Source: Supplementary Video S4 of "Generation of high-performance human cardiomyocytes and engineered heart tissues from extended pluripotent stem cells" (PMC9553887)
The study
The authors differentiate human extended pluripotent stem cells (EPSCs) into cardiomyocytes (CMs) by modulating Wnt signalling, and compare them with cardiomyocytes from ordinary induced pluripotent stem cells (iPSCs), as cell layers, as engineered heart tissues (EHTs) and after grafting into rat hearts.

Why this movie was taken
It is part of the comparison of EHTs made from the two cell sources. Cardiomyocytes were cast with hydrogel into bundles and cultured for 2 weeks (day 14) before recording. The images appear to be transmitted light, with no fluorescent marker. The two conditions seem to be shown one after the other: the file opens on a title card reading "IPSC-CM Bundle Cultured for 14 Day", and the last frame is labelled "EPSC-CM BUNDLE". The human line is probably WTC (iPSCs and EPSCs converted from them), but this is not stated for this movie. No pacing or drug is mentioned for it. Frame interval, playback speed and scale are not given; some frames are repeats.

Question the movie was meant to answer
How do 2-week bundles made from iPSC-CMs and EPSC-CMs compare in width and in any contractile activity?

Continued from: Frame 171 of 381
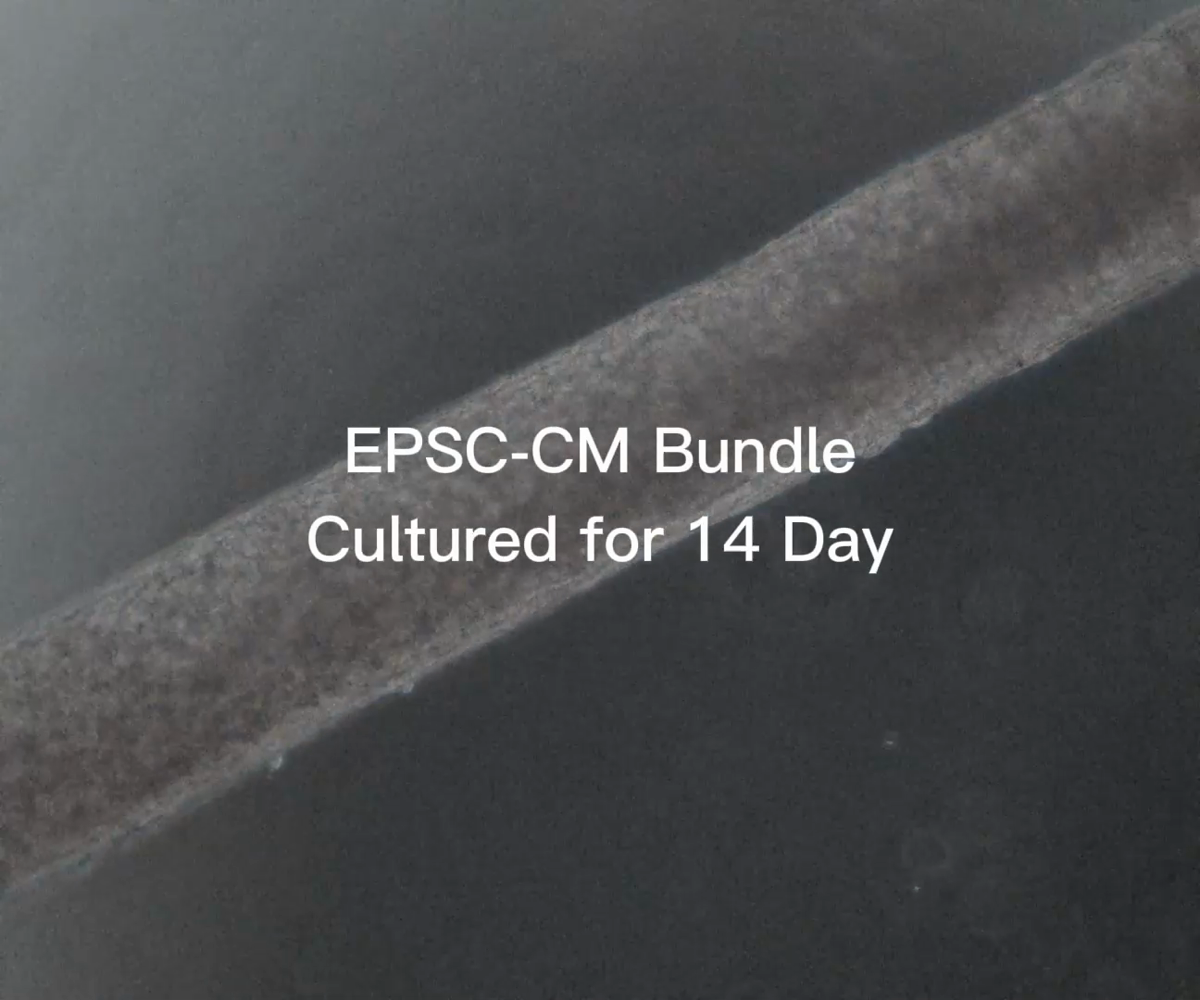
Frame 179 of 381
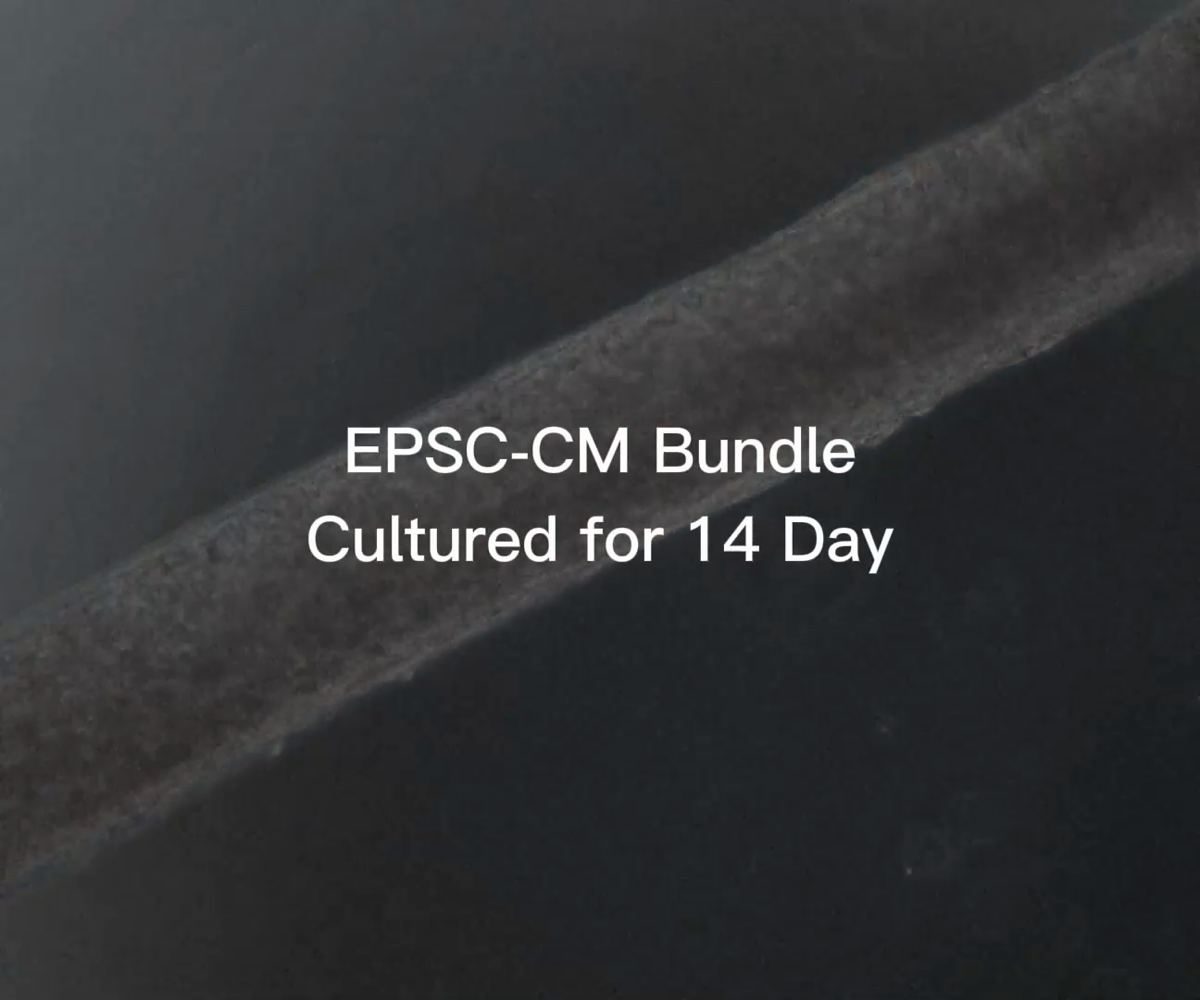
The iPSC-CM bundle completes the beat in both its phases. The tufts leave their sideways displacement within two or three frames, swing lengthwise past rest toward the larger tuft by about three percent of the cord's width, and settle to rest by the current frame. This is the same loop as in the earlier beats, so the order in which parts of the cord pull and let go is stable from beat to beat.

The return probably tracks falling cytosolic calcium and cross-bridge detachment, with stretched matrix and anchors recoiling. The swing past rest is slower than the onset and repeats each time, so a neighbouring stretch relaxing later than this one is a more likely cause than passive ringing, which the medium should damp.

Particles in the medium keep drifting toward the bundle at a slow, even pace and show no matching swing, which again places the motion in the tissue. Resting width is unchanged.

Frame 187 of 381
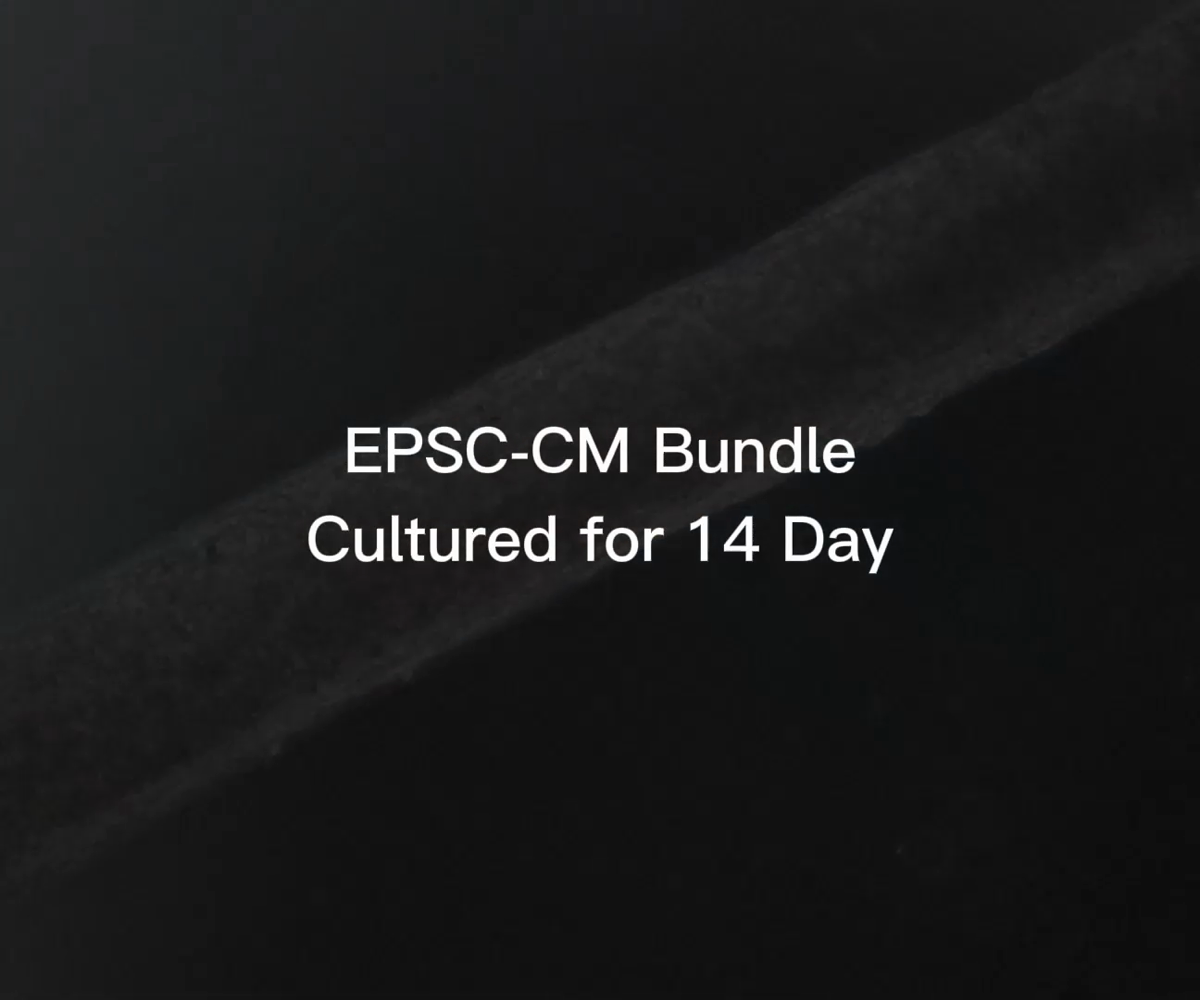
The iPSC-CM bundle stays at rest as its clip fades out. Its tufts and both margins hold their places to within frame jitter. This is the expected pause: with onsets about 23 frames apart and each visible movement lasting ten to twelve, the tissue should be in the quiet half of its cycle, when pacemaking cells would be slowly depolarising back to threshold while calcium is held in the sarcoplasmic reticulum. The loss of contrast is the video's fade, not a change in the tissue.

A faint particle in the medium still creeps toward the bundle while the cord stays put, so the slow drift does not visibly push the tissue. This supports the view that the quick excursions came from the cells.

The iPSC-CM baseline so far is an unchanged resting width and six small, regular, similar beats; force remains unknown. Nothing of the EPSC-CM tissue has appeared yet.

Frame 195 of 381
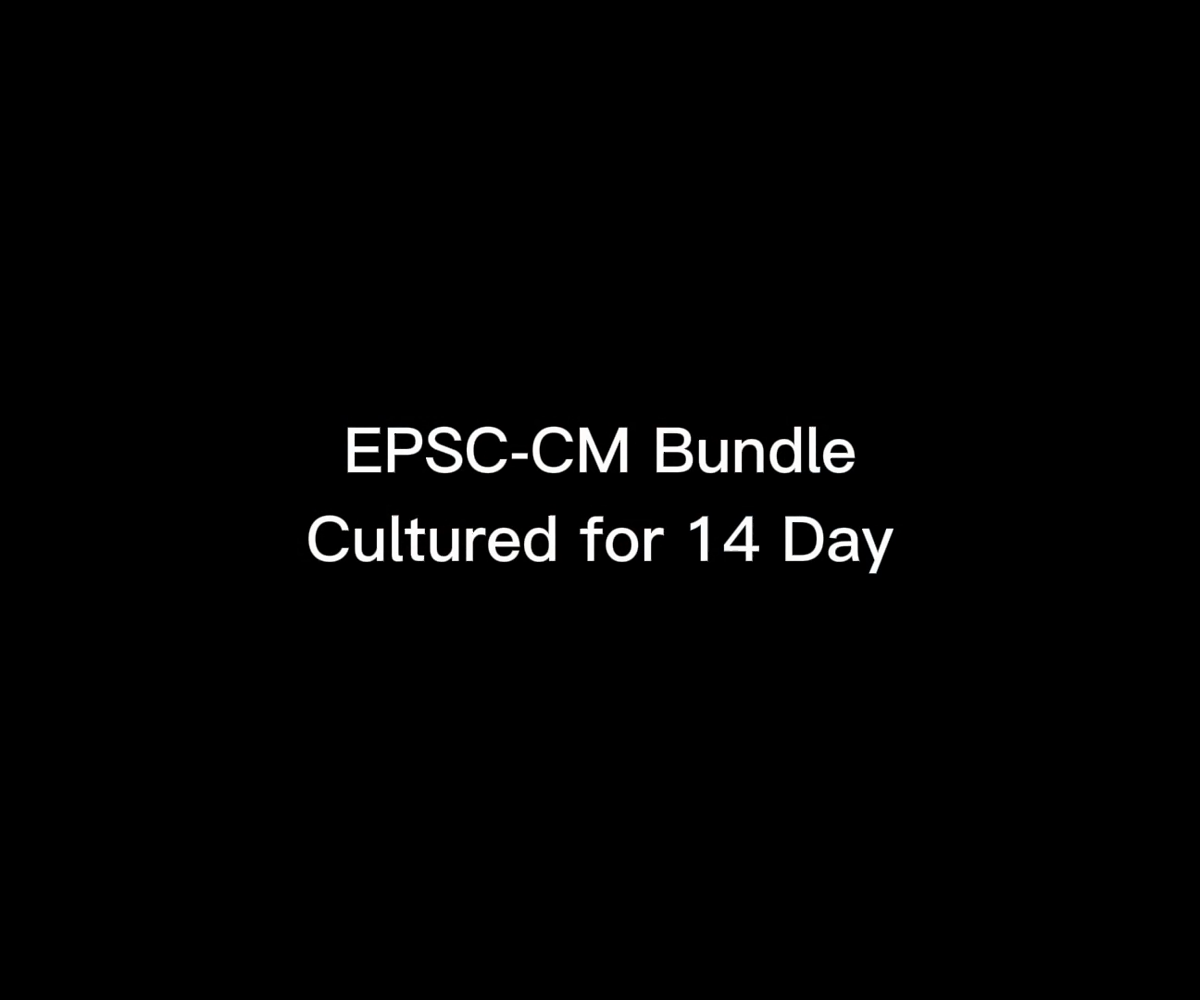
The iPSC-CM bundle fades completely to black about when its next beat is due. It rests while its margins can be followed well. In the last few visible frames, some 23 frames after the previous onset, its lower margin seems to shift slightly toward the tufted side, but the picture is then too dim and coarse to count this as a seventh beat. The disappearance is an edit, not a loss of tissue, and the EPSC-CM bundle has not yet appeared.

One earlier reading needs softening: while still visible, the cord was paler than the medium on its tufted side, so scattered or oblique light probably contributes to the contrast, and its darker middle need not mean a longer light path through cells and matrix.

The iPSC-CM reference is therefore a cohesive cord with regular but small beats. In the EPSC-CM bundle, a different width could come from cell number or gel compaction, and larger motion from stronger contraction or a softer, slacker load.

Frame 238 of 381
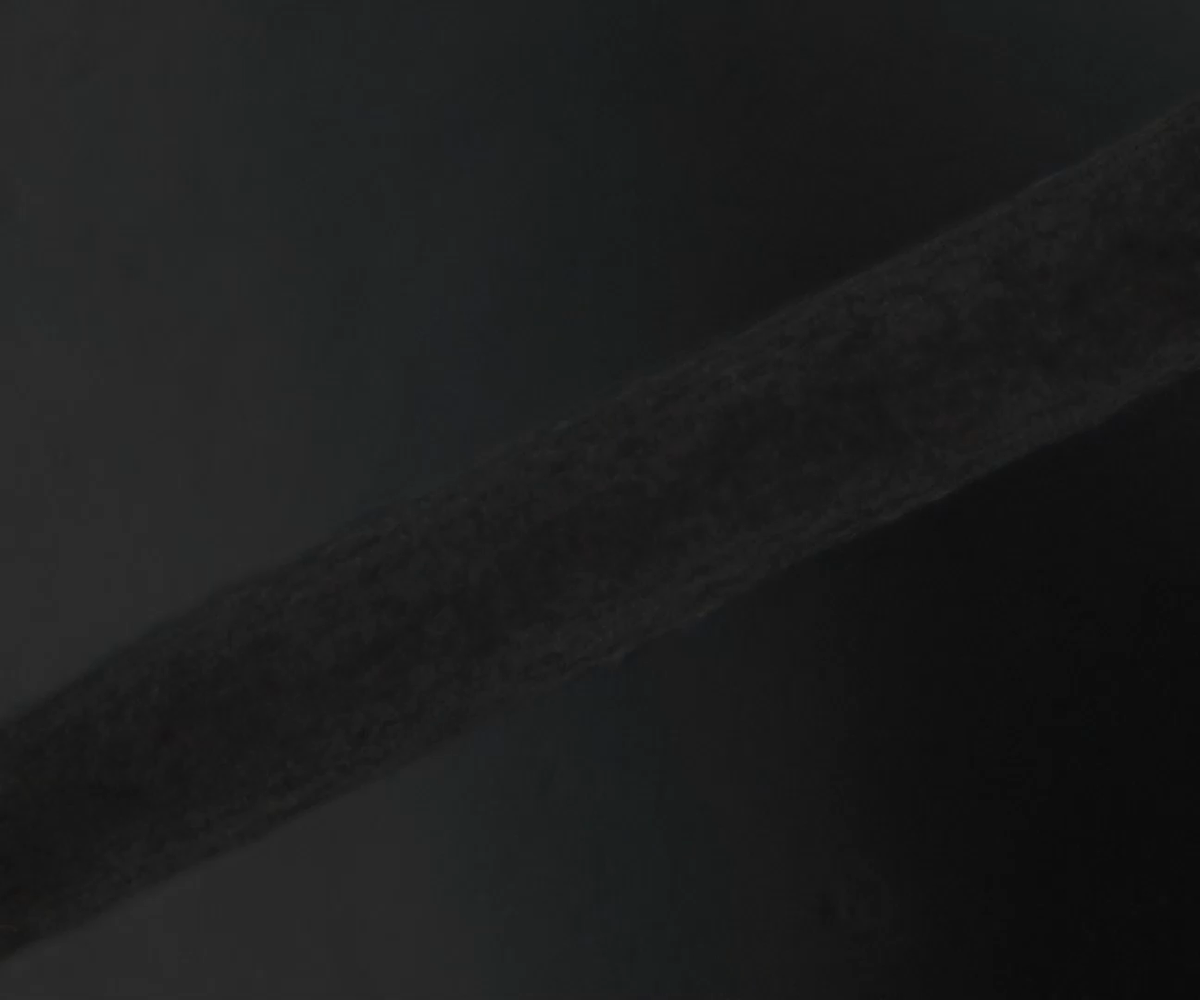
The EPSC-CM bundle is already beating as it fades in. In the first dim frames its landmarks jump along the cord away from the end with the notch in the upper margin, by up to about a fifth of the cord's width at the notch, and by the current frame they have swung past rest the other way, by about a seventh at the lower tuft. Debris in the medium stays put. Such a fast start fits near-synchronous calcium release in coupled myocytes; the reversal suggests that stretches on either side of this segment pull or let go at different times. With no pacing mentioned, the beat is probably spontaneous.

These cells and their gel have also formed one cohesive cord by day 14, spanning the field without a gap or marked neck. Measured square to its axis, it spans nearly a fifth of the field's width, practically the same as the iPSC-CM cord, if magnification matches. One bundle of each kind says nothing about variation.

Its interior is finely mottled, as in the iPSC-CM cord, and lengthwise streaks along the lower margin suggest surface cells or fibres drawn out by tension, though myofibril alignment is not resolved.

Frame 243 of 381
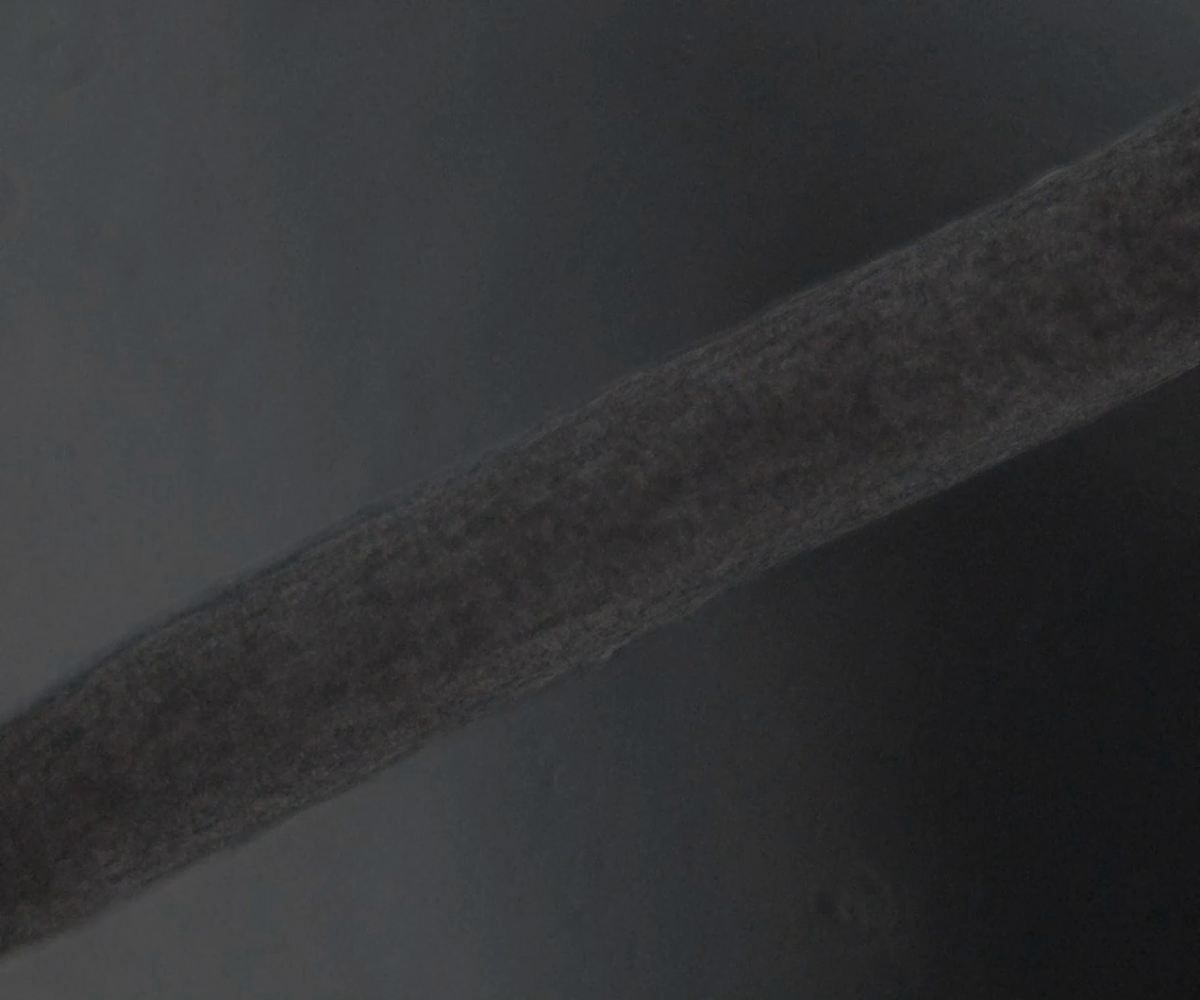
The EPSC-CM bundle is in the later phase of a beat. It reaches its farthest point toward the notch end, about a sixth of the cord's width at the tuft, just after the interval begins, and then glides slowly back toward rest without reaching it by the current frame. Debris stays in place. This glide is far slower than the jump that opened the beat, as expected when calcium is being cleared by SERCA and the Na/Ca exchanger and cross-bridges detach. The tuft lies farther toward the notch end than the notch itself has moved, so the segment between them is still slightly shortened, and a stretch beyond the notch end probably holds tension longest and keeps the segment displaced.

With both margins now sharper, the cord spans nearly a fifth of the field's width and keeps that width fairly evenly along its length, as the iPSC-CM cord does. The even width suggests cells are spread, and pulling on the gel, fairly uniformly.

Lengthwise streaks now show along both margins around a mottled core, probably elongated cells or fibres following surface tension. The core shows no clear orientation, so alignment of its myocytes remains unknown.

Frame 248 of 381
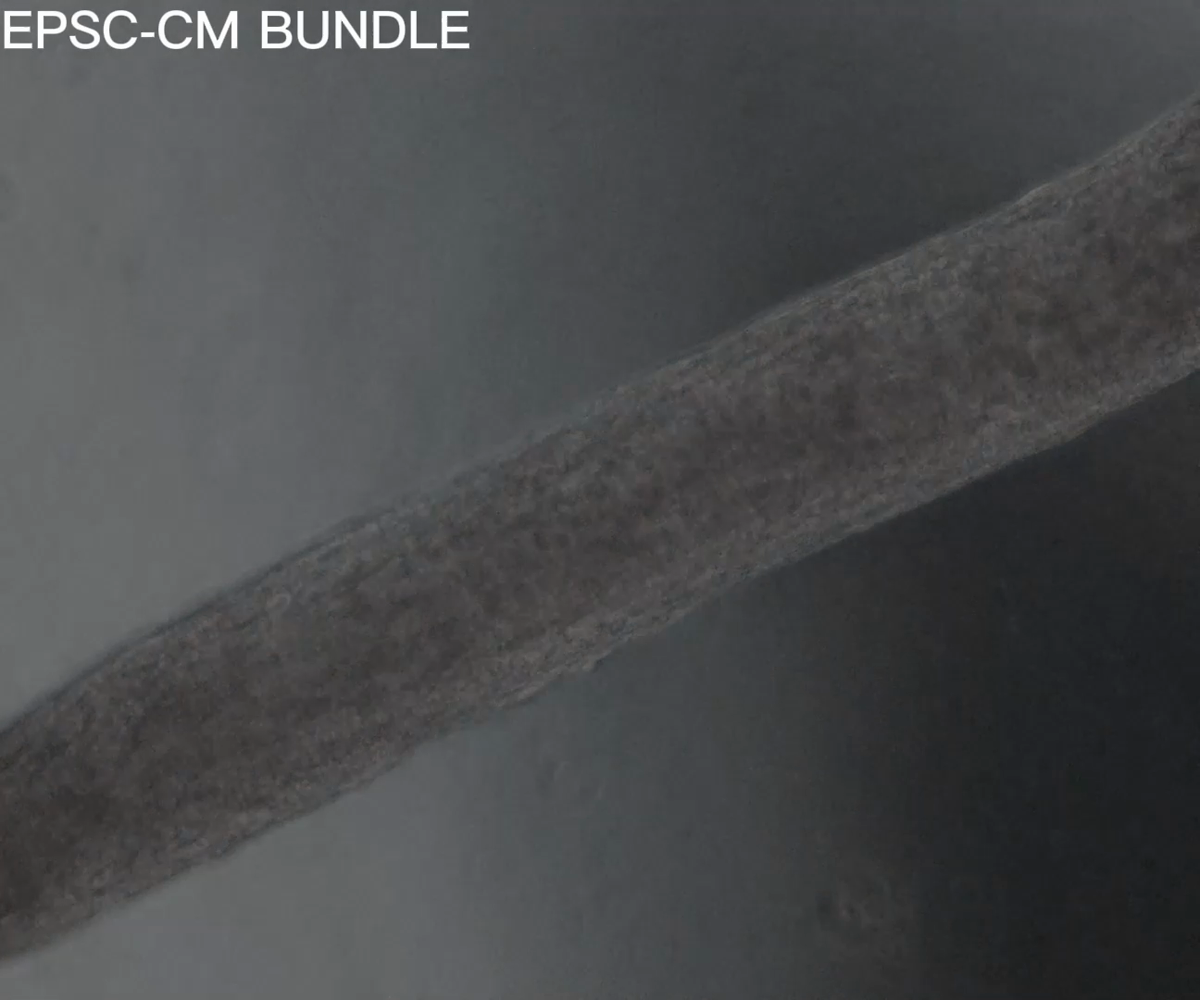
The EPSC-CM bundle relaxes: the small tuft on its lower margin and the notch on the opposite margin glide together away from the notch end by roughly a tenth of the cord's width, and by the current frame they are nearly at rest. Debris in the medium stays in place, so the tissue itself is moving. The steady slide over five frames continues the slow glide of the later phase of the beat and contrasts with the one- to two-frame jump that began it.

Falling calcium, detaching cross-bridges and recoil of stretched matrix and anchors would account for this. Tuft and notch end up moving by similar amounts, so whatever slight shortening remained between them is being undone.

The displacement is mainly lengthwise and larger than anything in the iPSC-CM cord, whose beats moved the tissue by only about a twentieth of its width, partly sideways. Larger displacement alone does not show greater force, since load and stiffness are unknown.

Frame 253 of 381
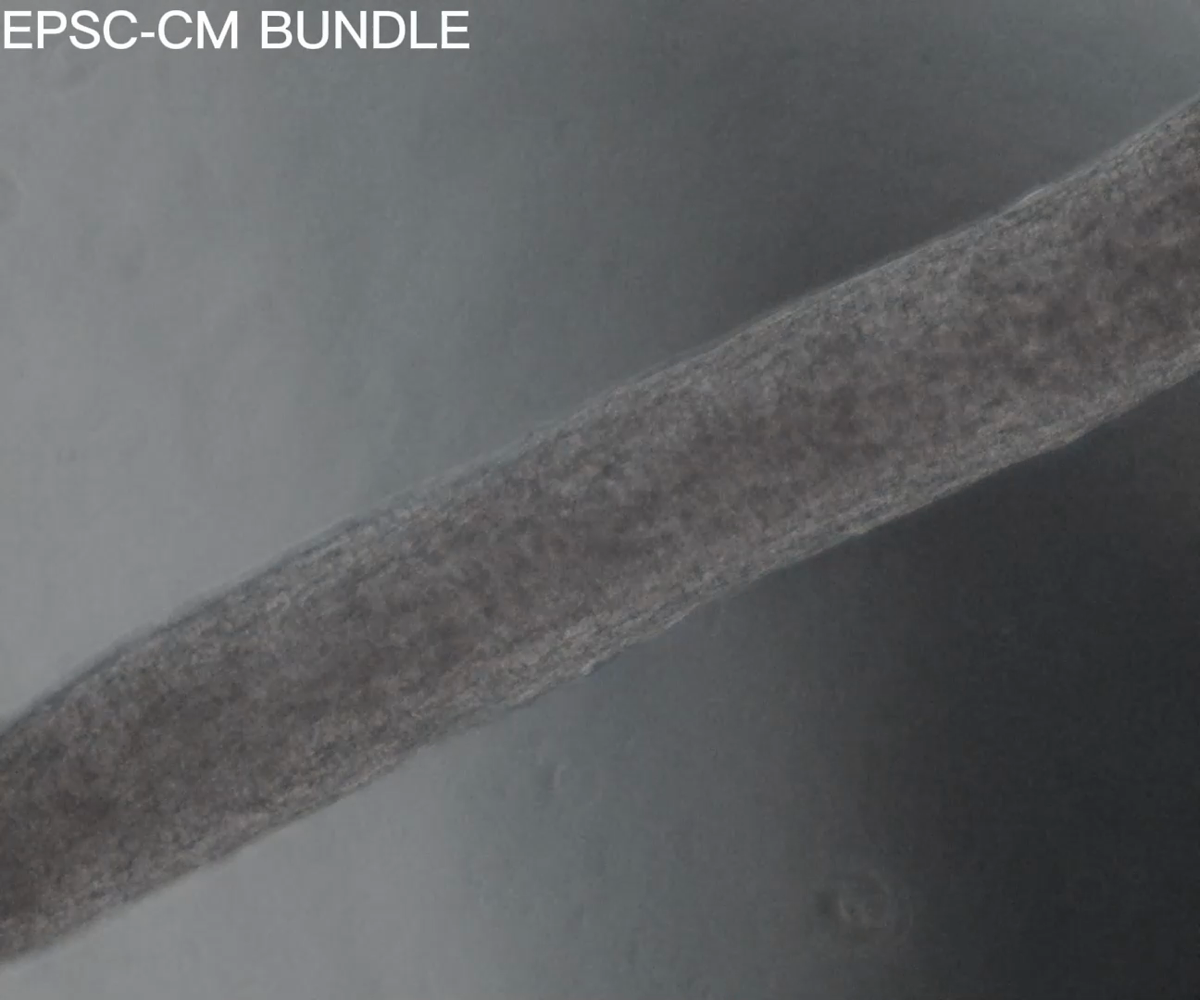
The EPSC-CM bundle finishes relaxing and comes to rest. Its lower tuft and the opposite notch creep the last one or two percent of the cord's width away from the notch end, ever more slowly, and then hold still, while debris in the medium does not move.

This tapering approach fits the tail of relaxation, when little calcium remains in the cytosol, few cross-bridges are attached and the matrix recoils slowly. The cells would then enter the pause in which calcium is back in the sarcoplasmic reticulum and pacemaking cells drift toward threshold. Slow passive settling of the gel fits less well, because the movement is the end of a continuous out-and-back excursion.

The resting width is nearly a fifth of the field, practically that of the iPSC-CM cord.

